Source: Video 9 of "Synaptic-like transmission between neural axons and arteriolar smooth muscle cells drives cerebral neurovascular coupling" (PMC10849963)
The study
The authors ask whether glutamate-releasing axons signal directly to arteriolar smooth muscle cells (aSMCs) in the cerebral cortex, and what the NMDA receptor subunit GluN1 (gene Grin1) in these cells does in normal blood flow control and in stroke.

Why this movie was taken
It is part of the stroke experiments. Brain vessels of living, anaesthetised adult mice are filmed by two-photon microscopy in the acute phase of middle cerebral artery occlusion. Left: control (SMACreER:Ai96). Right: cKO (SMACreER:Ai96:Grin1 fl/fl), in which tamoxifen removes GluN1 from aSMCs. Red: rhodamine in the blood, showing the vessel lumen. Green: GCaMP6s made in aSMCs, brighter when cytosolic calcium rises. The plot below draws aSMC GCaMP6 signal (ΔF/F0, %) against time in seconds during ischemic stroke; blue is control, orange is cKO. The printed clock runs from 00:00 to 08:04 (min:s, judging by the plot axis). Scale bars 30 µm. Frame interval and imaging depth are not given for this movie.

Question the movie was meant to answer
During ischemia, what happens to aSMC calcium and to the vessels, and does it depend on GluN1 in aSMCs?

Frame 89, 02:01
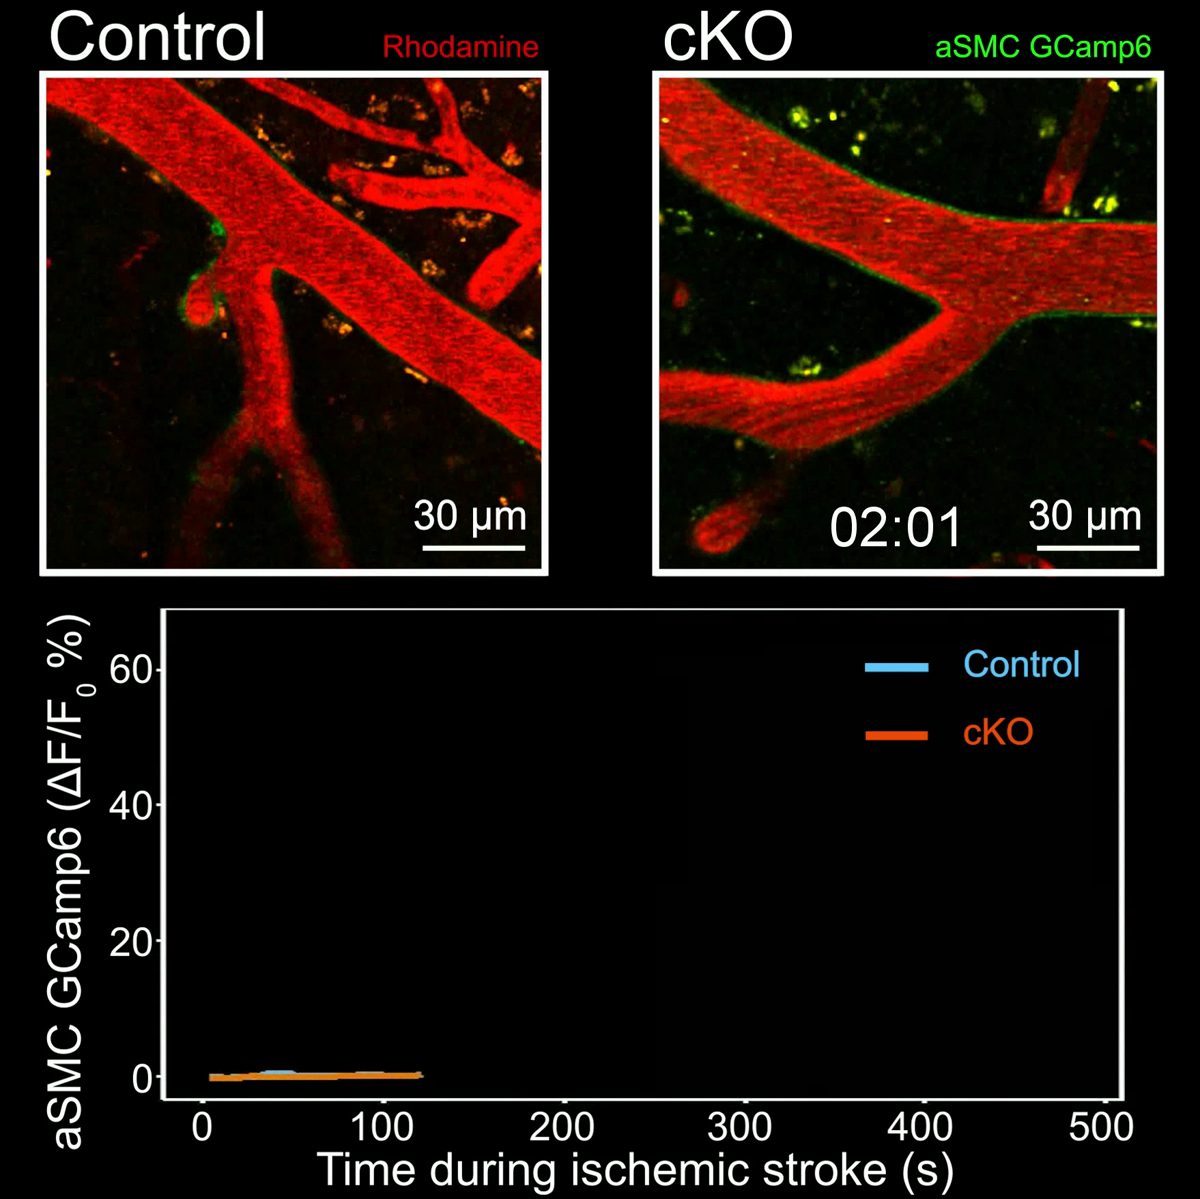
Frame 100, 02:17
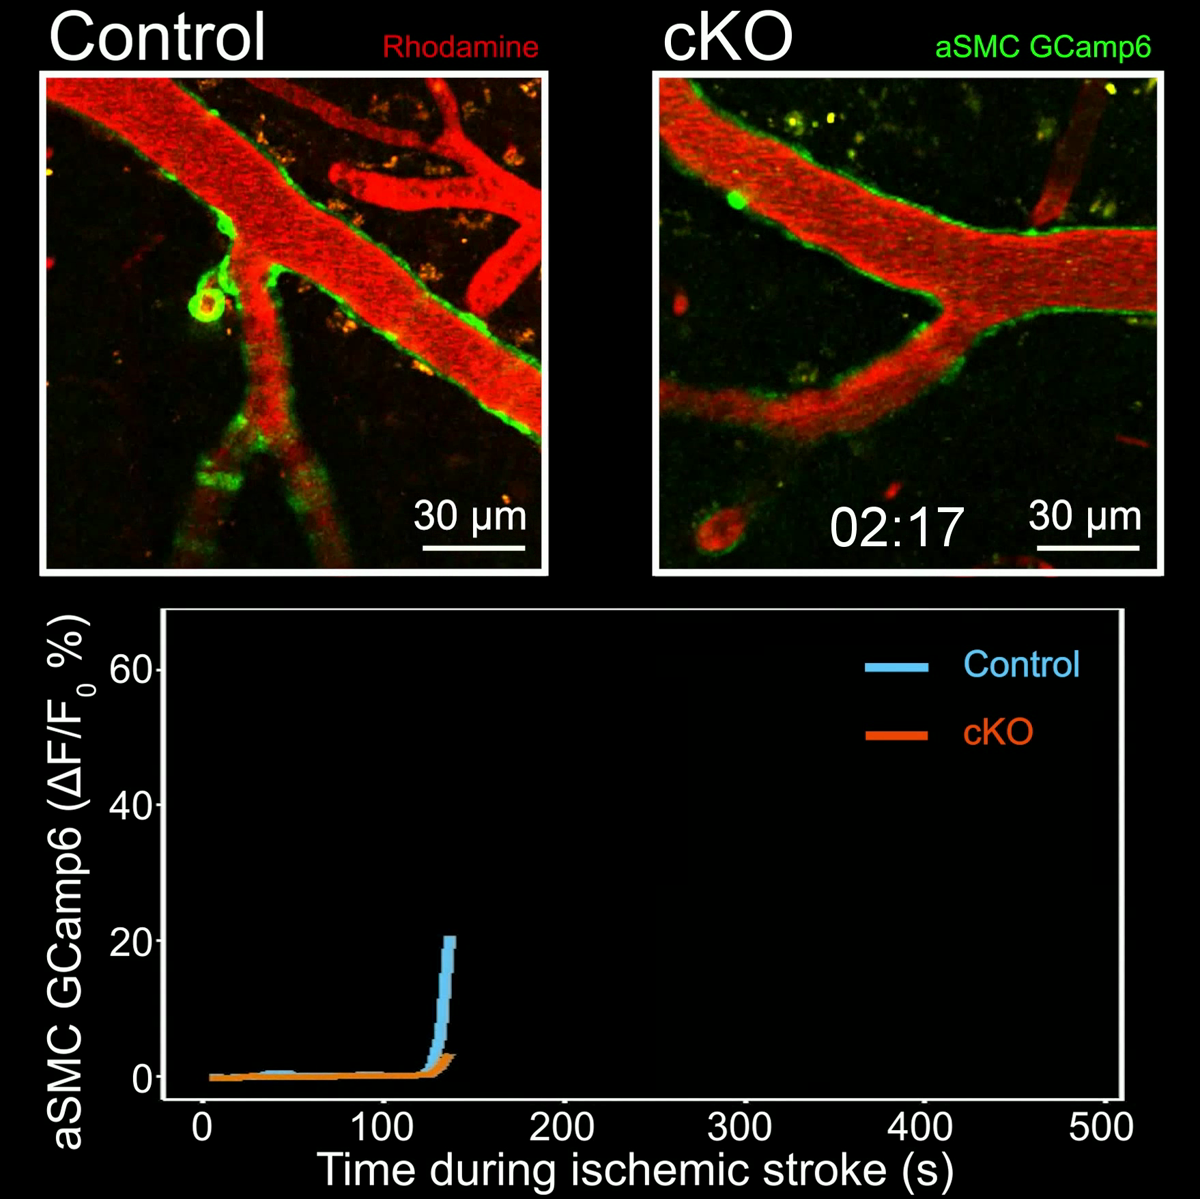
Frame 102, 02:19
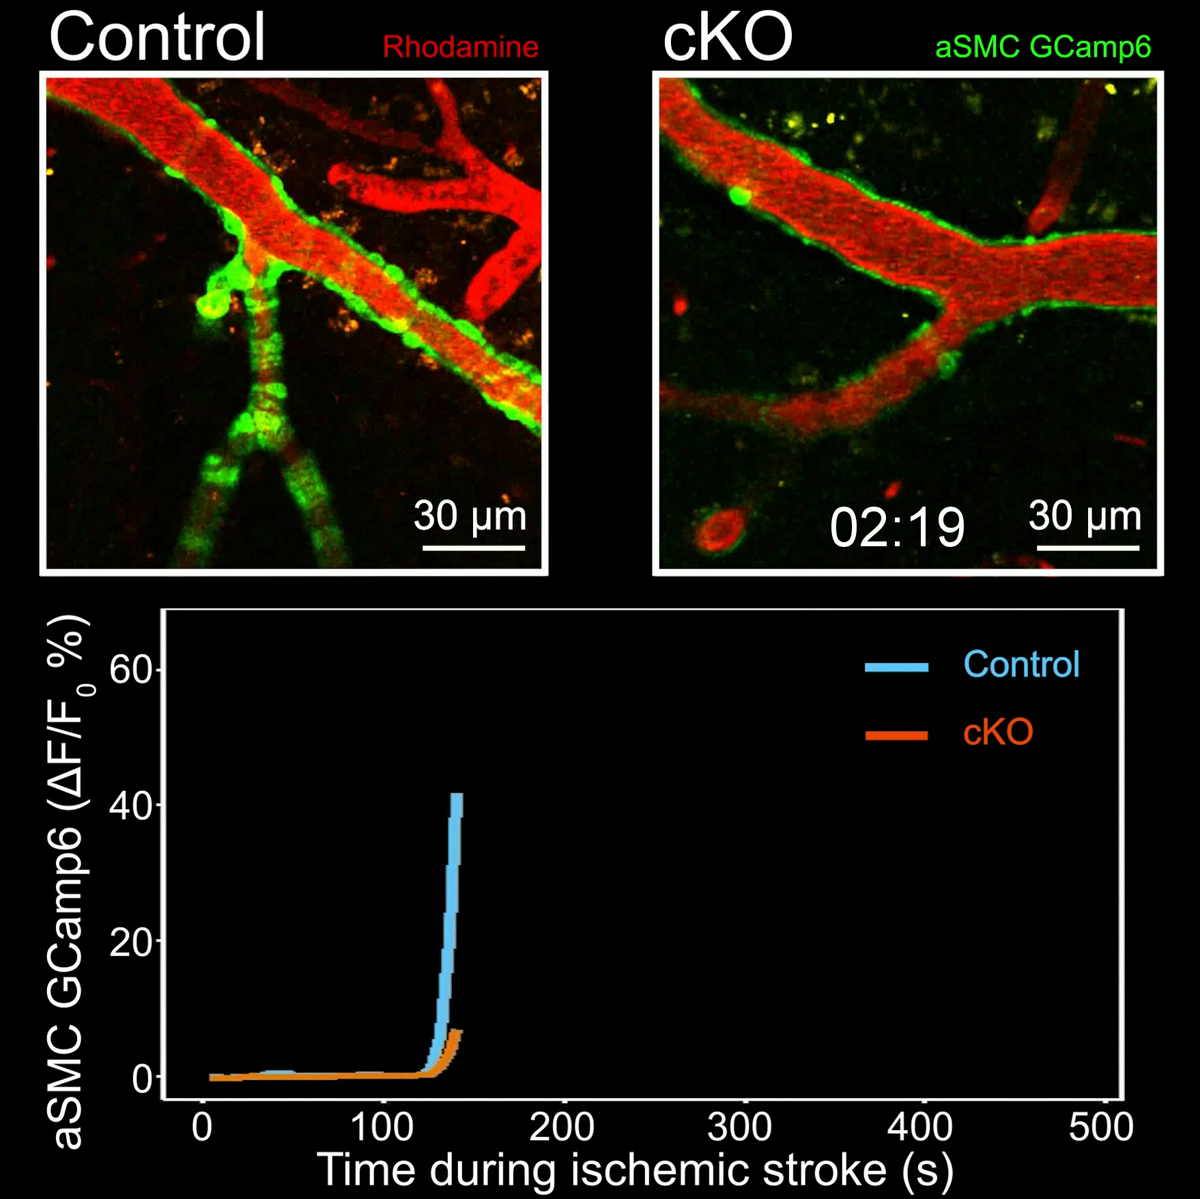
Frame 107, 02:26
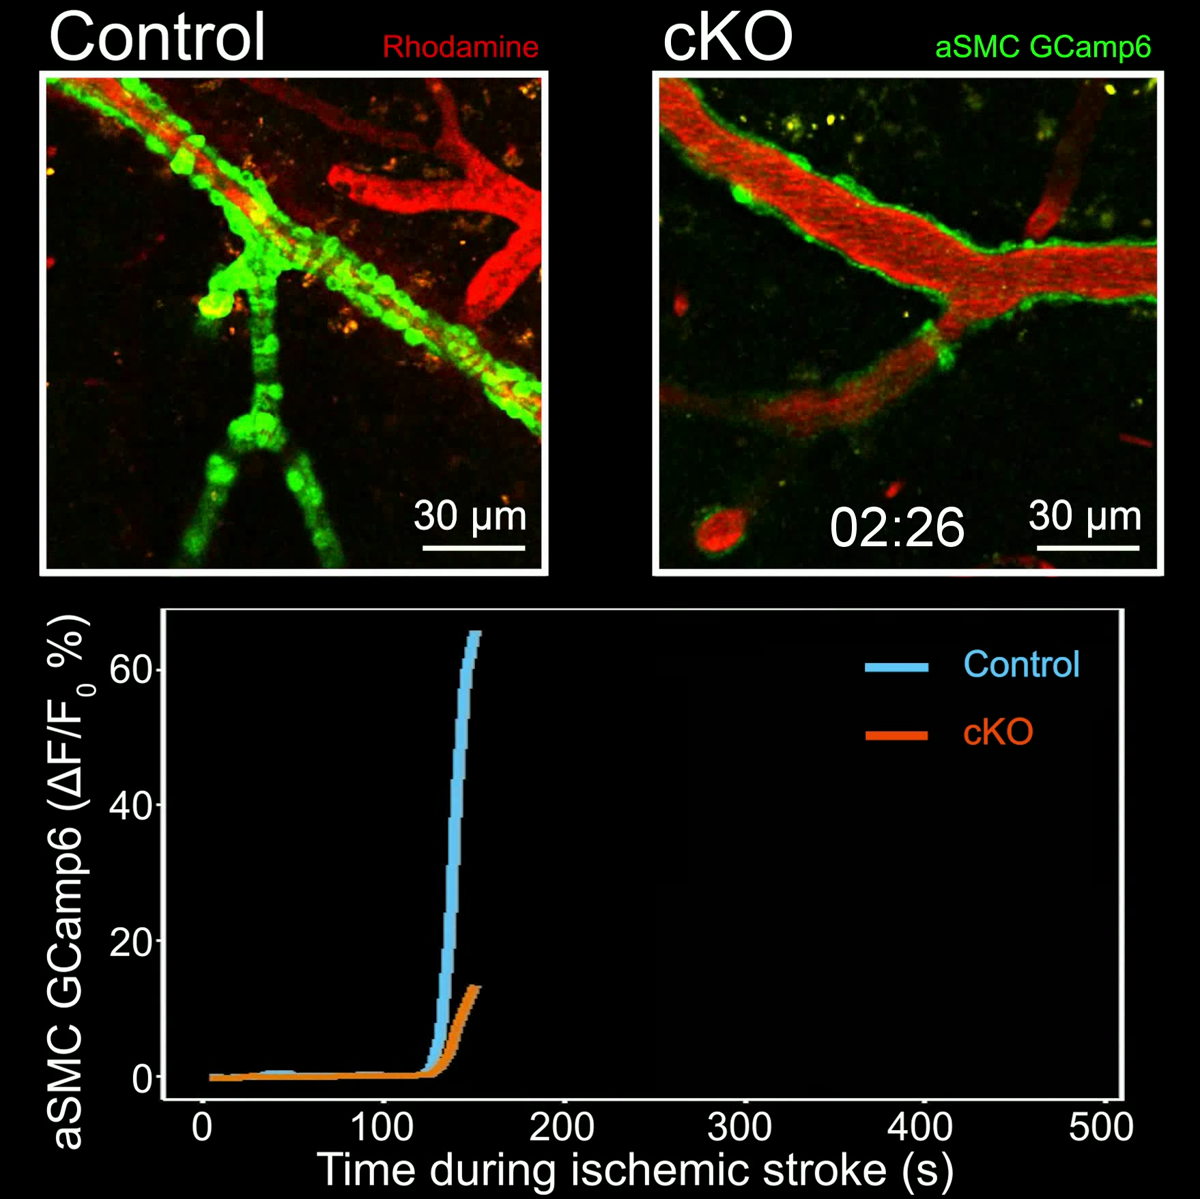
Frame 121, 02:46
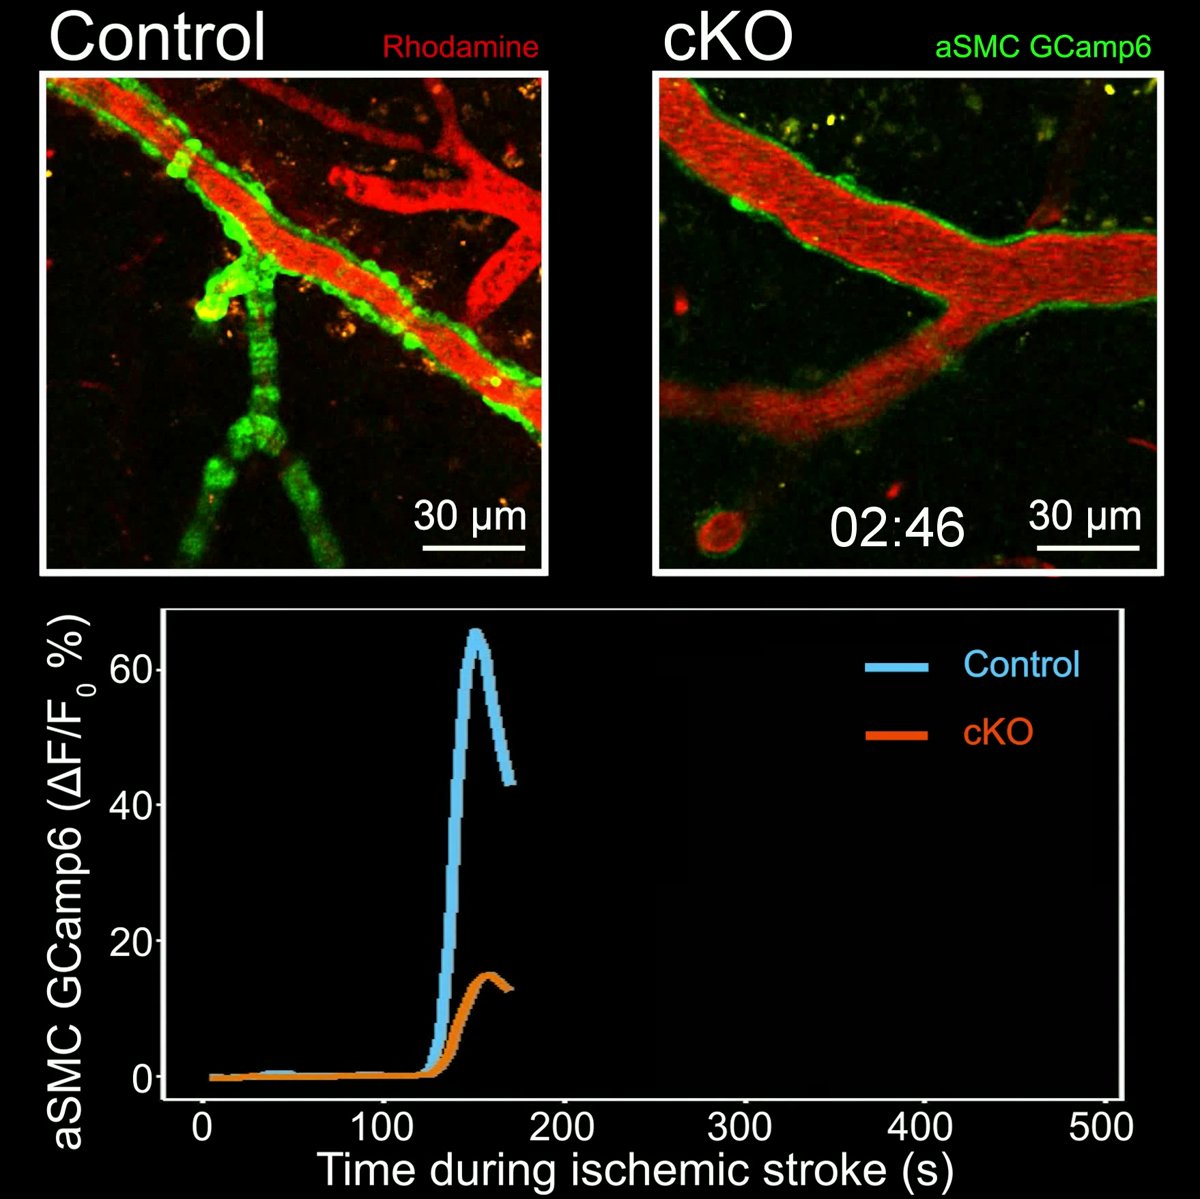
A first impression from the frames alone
Constriction travels in segmental steps and slows beyond the branch point. The wall narrows at sharp steps (02:17-02:19), starting beside the neighbouring vessels. The earlier measurements gave about 30-40 µm/s up to the branch point and about 10 µm/s beyond it, with calcium also late there. Spreading depolarization moves in the tens of µm/s in other work, but a slowdown at a branch point is also expected if current passing between muscle or endothelial cells is drained by the branch. This is inference; the wave itself is not imaged.

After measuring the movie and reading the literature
Artery narrowing in stroke: branch-point slowdown not shown
In one artery filmed during one stroke wave, narrowing begins within about two seconds along the whole visible trunk but deepens later beyond a branch; whether the branch causes this lag is untested, and the lumen's change of pace is not centred on the branch.

The tests that would decide this could not be run: the tissue wave is not imaged here, there is one control artery with one branch, and nothing was blocked. What follows concerns that one vessel.

When the ischaemic wave arrives, muscle calcium rises and the lumen falls from about 24 to 5-9 µm. The first reader saw the narrowing begin beside the neighbouring vessels, advance in sharp steps and slow beyond the branch.

The lag is real. Half-narrowing comes at about 139 s on the right and 141-143 s beyond the branch, and a line broken at the branch gives 57 then 16 µm/s. Far wall calcium is also later.

Calling it a front that slows at the branch goes too far. Each sixth frame is a copy, so samples are 1.65 s apart and the far stretch is only 37 µm. The far side is measurably slower at 40, 50 and 60% narrowing but not at 5, 10, 20 or 30%, so in 3 of 7 levels. The lumen data break best at 115-145 µm in 7 of 7 levels, never at the branch. The likeliest reading is that the far wall deepens its contraction more slowly. The steps are not in the width profiles outside the wide branch mouth.

Some measurements go the other way. The upper edge lags by up to about 1 s across the branch and is slower beyond it from 2 µm displacement up. Lower-wall calcium at 10% is slower on the far side, with its break at the branch edge; over all calcium tests the difference excludes zero in 2 of 12 and the break sits at the branch edge in 3 of 12. With so little data, equal onset speed is not proved.

The side branch starts with the near trunk and completes sooner, and calcium starts together at the near trunk wall, the branch corner and the loop. A branch that is itself active is less likely to act as a passive drain; this is inference. The cKO vessel has slow stretches before its branch, though its constriction is weak and its genotype differs. Video 8 has no branched trunk.

The paper shows constriction and calcium at cross-sections, not along the vessel. The nearest paper opened reports constriction with a 77.5 µm/s calcium wave in SD. I put local response to a fast wave at about 65% and branch loading at about 10%.

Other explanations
(1) Current between wall cells drained by the branch: about 10%. FOR: late-level slowing 3 of 3, upper-edge lag, lower-wall calcium onset. AGAINST: lumen break not at the branch 7 of 7; side branch active with the near trunk, so less likely a passive drain; cKO slow stretch before its branch. Conducted calcium waves in mesenteric artery ran at 158 µm/s, another bed. Untested: no block, no voltage. (2) Tissue wave that curves, slows or arrives from depth near the branch: about 15%. FOR: early calcium at the branch-point loop. AGAINST: near trunk wall equally early; depth and tissue not imaged. (3) Far lumen held open passively by displaced or blocked blood: about 6%; flow direction unknown; does not explain late calcium. (4) Measurement alone (frame edge below 21 µm, focus shift, wide branch mouth, saturated green): about 4%; both edges and calcium show a lag, but it explains the apparent steps.

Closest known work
Nearest, opened: PMC8037646, mouse KCl-evoked SD; arteriolar constriction (to 75% of baseline) coincides with an astrocyte calcium wave at 77.5 ± 25.2 µm/s, synchronous in the field. Same: fast wave with nearly simultaneous constriction. Differs: penetrating arterioles, no ischaemia, no muscle calcium, no timing along a vessel. PMC9714680 (opened): rat CSD blood-volume wave 3.49 mm/min, about 58 µm/s; no branch timing. PMC6169741 (opened): conducted muscle calcium and constriction in rat mesenteric arteries and arcades, 158 µm/s; other bed and stimulus. PMC10942987 and PMC6971292: abstracts seen only. What is left as new: only the order of muscle calcium and narrowing along one pial trunk and its branch; no paper found on slowing at a branch point.

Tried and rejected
My earlier wording that the side branch closes first and that the loop leads all calcium: narrowed, since onset and half-times match the near trunk and the near upper wall is as early as the loop. Planar wave fit to calcium (21 µm/s, error about 1 s), biased because walls move into fixed pixels. Red thresholds 50 and 130: noisy. First cKO centreline: ran along the lower wall, redrawn. Video 8 speed: too fast for the sampling. Searches for branch-point slowing: checks, none found.

